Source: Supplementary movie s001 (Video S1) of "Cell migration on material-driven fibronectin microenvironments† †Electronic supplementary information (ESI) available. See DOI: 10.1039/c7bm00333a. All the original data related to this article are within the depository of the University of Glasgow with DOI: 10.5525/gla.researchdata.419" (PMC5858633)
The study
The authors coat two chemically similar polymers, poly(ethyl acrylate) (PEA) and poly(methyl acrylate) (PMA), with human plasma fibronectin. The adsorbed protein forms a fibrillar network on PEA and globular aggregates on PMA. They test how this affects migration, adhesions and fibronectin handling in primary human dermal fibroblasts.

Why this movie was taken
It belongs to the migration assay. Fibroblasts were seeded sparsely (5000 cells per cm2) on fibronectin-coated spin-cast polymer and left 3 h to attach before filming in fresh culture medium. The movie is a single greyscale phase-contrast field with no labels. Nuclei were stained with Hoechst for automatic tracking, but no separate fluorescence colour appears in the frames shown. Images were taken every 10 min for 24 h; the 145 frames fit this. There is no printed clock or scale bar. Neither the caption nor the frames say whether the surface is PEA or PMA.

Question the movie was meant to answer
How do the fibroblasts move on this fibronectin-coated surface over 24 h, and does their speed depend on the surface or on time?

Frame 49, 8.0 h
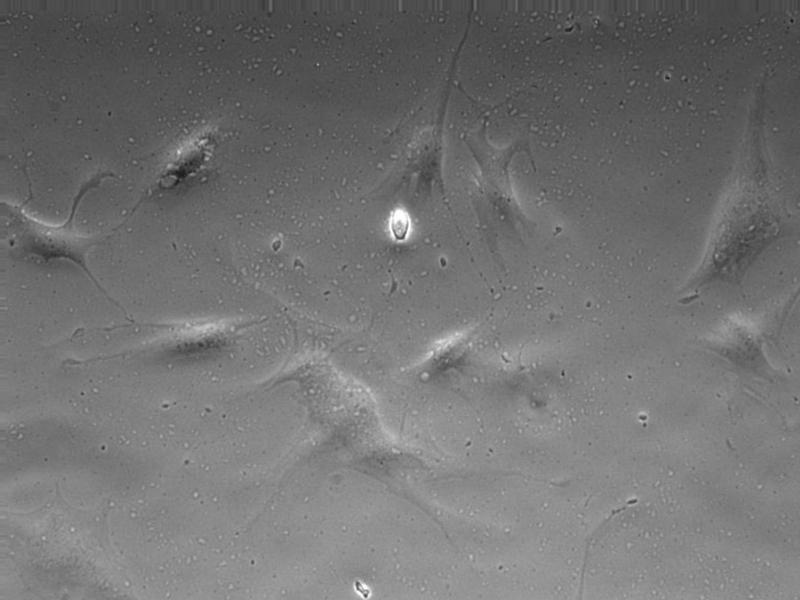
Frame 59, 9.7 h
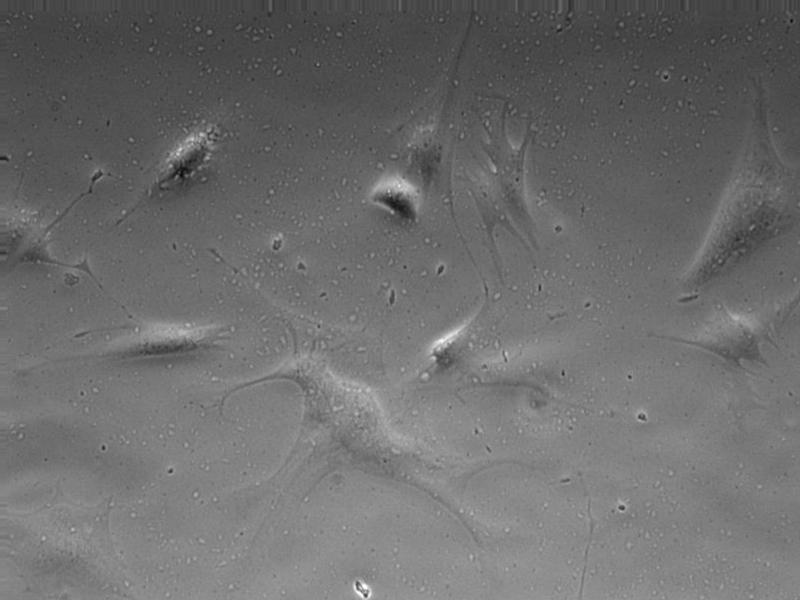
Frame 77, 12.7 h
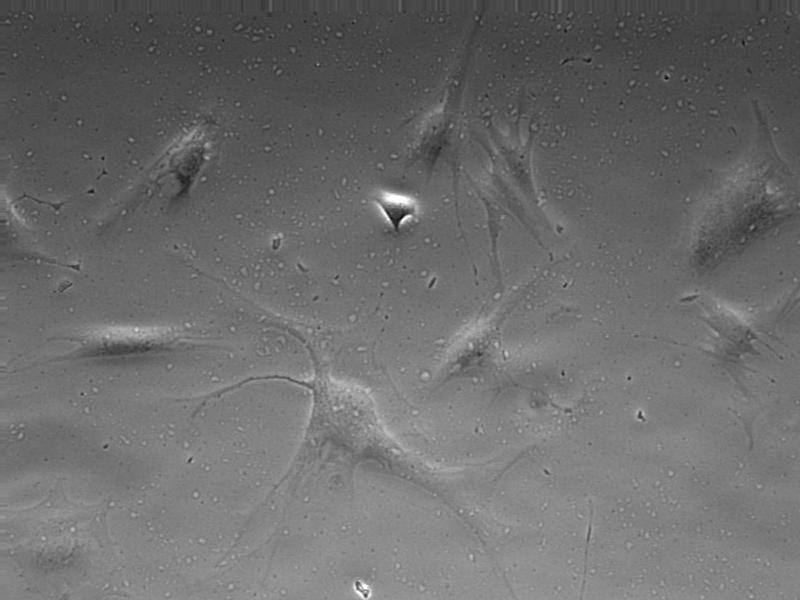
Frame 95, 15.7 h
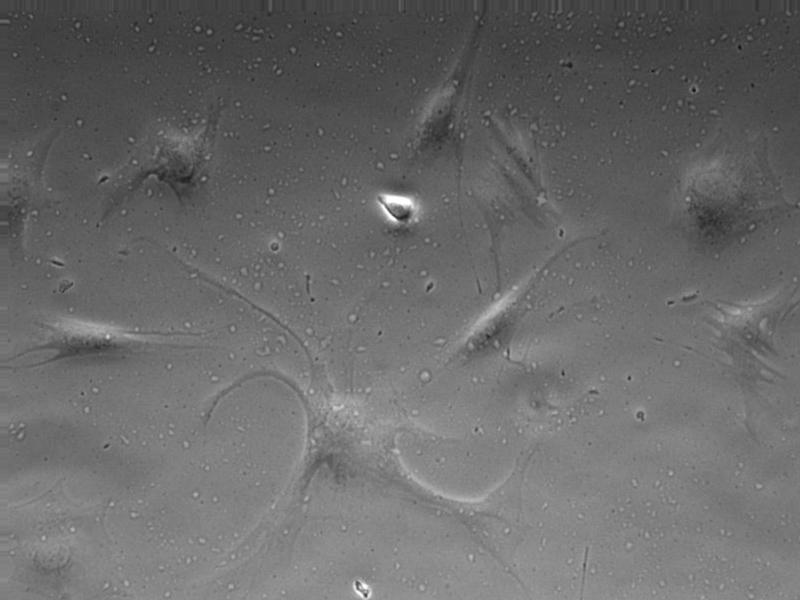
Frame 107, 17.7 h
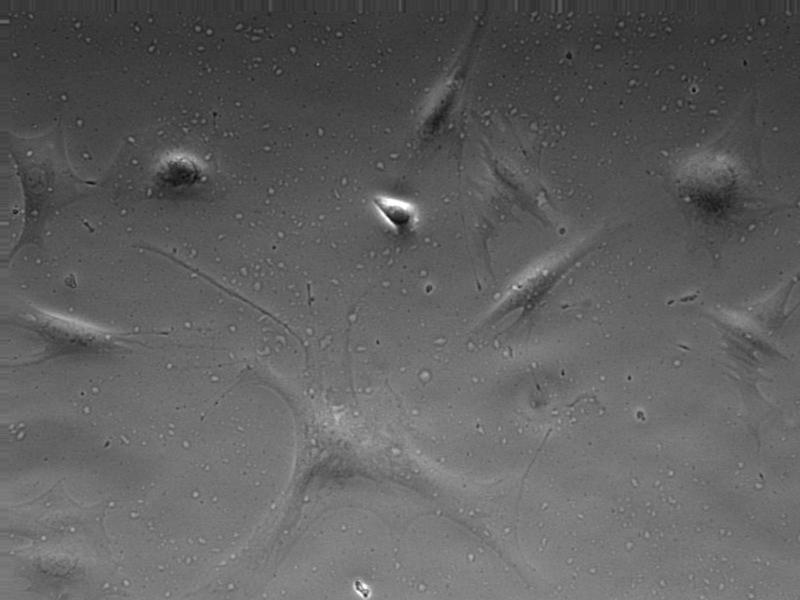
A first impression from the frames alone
A repeatedly collapsing cell returns to the same spot, even from a displaced position and without a visible foot there. Seen: the spheres near 7.5, 11.5, 16.3 and 23.2 h lie within a small fraction of a rounded cell's width of one another. Between collapses the spread body sits up to about one diameter closer to the elongated neighbour (crescent at 8.8 to 10.8 h, compact cell at 15.7 h). At 10.8 h and 15.7 h no foot is visible at the home spot, yet by 11.5 h and 16.3 h the sphere is back on it. Simple recoil onto the surviving visible anchor should have left the cell in the upper position. Inference: a sub-resolution elastic tether (retraction fibre or membrane nanotube), a locally stickier fibronectin patch, or a shallow dip in the spin-cast film that collects a loose cell. Each gives a different return path.

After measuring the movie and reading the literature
A fibroblast keeps returning to one foothold
One weakly spread skin fibroblast shuttled over a short range for 24 hours; in 6 of its 8 late trips to the lower end a visible foot reached the place first, so no hidden tether is needed there, but two trips, the very ones the first reader flagged, were completed while round without a foot seen reaching it.

This rests on one cell. It is a small, thick fibroblast on the fibrillar fibronectin (PEA) surface, identified by matching the field to Fig. 2a, and it moves up and down a short axis below an elongated neighbour.

The first reader noticed four spheres on nearly one spot. The four are close: 4.7 px scatter against 16.1 px for all later positions, with negligible drift. They are also a choice. Counting all six clear spheres gives p = 0.65, and all ten compact episodes p = 0.70. Rounding is therefore not tied to one spot. The cell is confined relative to most shuffled walks, but not when blocks are as long as a cycle (p = 0.23).

How does it get back? I looked at every late trip to the lower end. In 6 of 8 a dark foot reaches within about 5 px of the place before or as the body arrives, and four of those trips never produce a full sphere. The place is a recurrent foothold, and ordinary crawling, extend, attach, release the rear, is enough for these.

The remaining two trips are the ones the reader flagged. After 10.8 h a new foot does appear in the next two frames, which the stills missed, but it stops about 15-18 px short; the cell then rounds and travels 18 px more with no foot seen. After 15.7 h no leading foot is resolved, and the only visible fibre trails away from home. A brief or hidden foot is the simplest reading, but it is inferred. Each return takes about 40 min, which speaks against a snapping tether without excluding a slow, invisible one.

Why the foothold recurs is untested. Fig. S6 shows that the fibronectin layer on PEA has micrometre-scale holes even without cells, so a surface feature is plausible. The cell's own footprint is also plausible: MDCK cells on fibronectin tracks reverse at the edge of visited ground. Against it here, Fig. 5b shows no increase of reorganisation with time on PEA. Rounding after partial loss of adhesion is known.

The other movie has no comparable cell, and the paper shows this cell without comment. Imaging every few seconds through a return, with an adhesion label and fibronectin staining of the spot, would decide.

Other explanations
The cause of recurrence overlaps with the best explanation, so these do not sum to 1.
1. Sticky or structured surface patch, 0.25. For: the foothold recurs in 6 of 8 excursions, next to a cluster of specks, with speckle there from the first frames; Fig. S6 shows micrometre-scale dark holes in the fibronectin layer on PEA without cells, so the surface is not uniform. Against: upper corners also recur by eye; the spot itself was never imaged for fibronectin.
2. Own footprint memory, 0.3. For: back-and-forth over visited ground; known in other cells. Against: confinement is not significant with blocks as long as a cycle (p = 0.23); no regular period (autocorrelation about 0.17); Fig. 5b shows no rise in fibronectin reorganisation on PEA between 6 and 22 h.
3. Elastic tether or nanotube, 0.08. For: the two returns without a foot reaching the spot. Against: about 40 min, no strand toward home, a trailing strand pointing away at 96-98. Not excluded below resolution.
4. Shallow dip, 0.06. For: round movement at 69-71 and 95-98; film defects exist on PEA. Against: the sphere leaves within 10-40 min and compact forms sit elsewhere. No height data at this place.
5. Selection of the tightest turning points: contributes for certain (p = 0.65-0.70 when all are counted).
6. Drift: excluded.

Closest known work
Nearest opened: PMC8257581 (passages), Cell migration guided by long-lived spatial memory. Same: back-and-forth within visited ground. Differs: many MDCK cells on micropatterned fibronectin tracks, footprint tested with conditioned substrates and staining. Left as new here: one unpatterned dermal fibroblast that sometimes rounds fully at the lower reversal and re-uses one foothold; no mechanism.
PMC10165398 (passages), Dynamics of cell rounding during detachment. Same: contractile rounding with retraction fibres after partial loss of adhesion. Differs: enzyme-forced, no repeated return.
Abstract or opening only, not opened: PMC7614879 (retraction fibres and memory in mitotic rounding); PMC5436877 (protrusion-retraction model on fibronectin).

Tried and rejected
Automatic foot-tip tracking by two methods: contaminated by debris and phase shadow. Background-subtracted segmentation: merged the neighbour and left a ghost. Dip search in the median image: obscured by the ghost, specks only. Bright-blob census in s002: did not isolate round cells. Regular period: weak. My earlier claim that a foot precedes two of three flagged returns was too generous: at 67-68 it stops about 15-18 px short. My earlier single confinement p of 0.0002 was for one block length; it weakens to 0.23 at the longest. No control track of neighbouring cells was made.

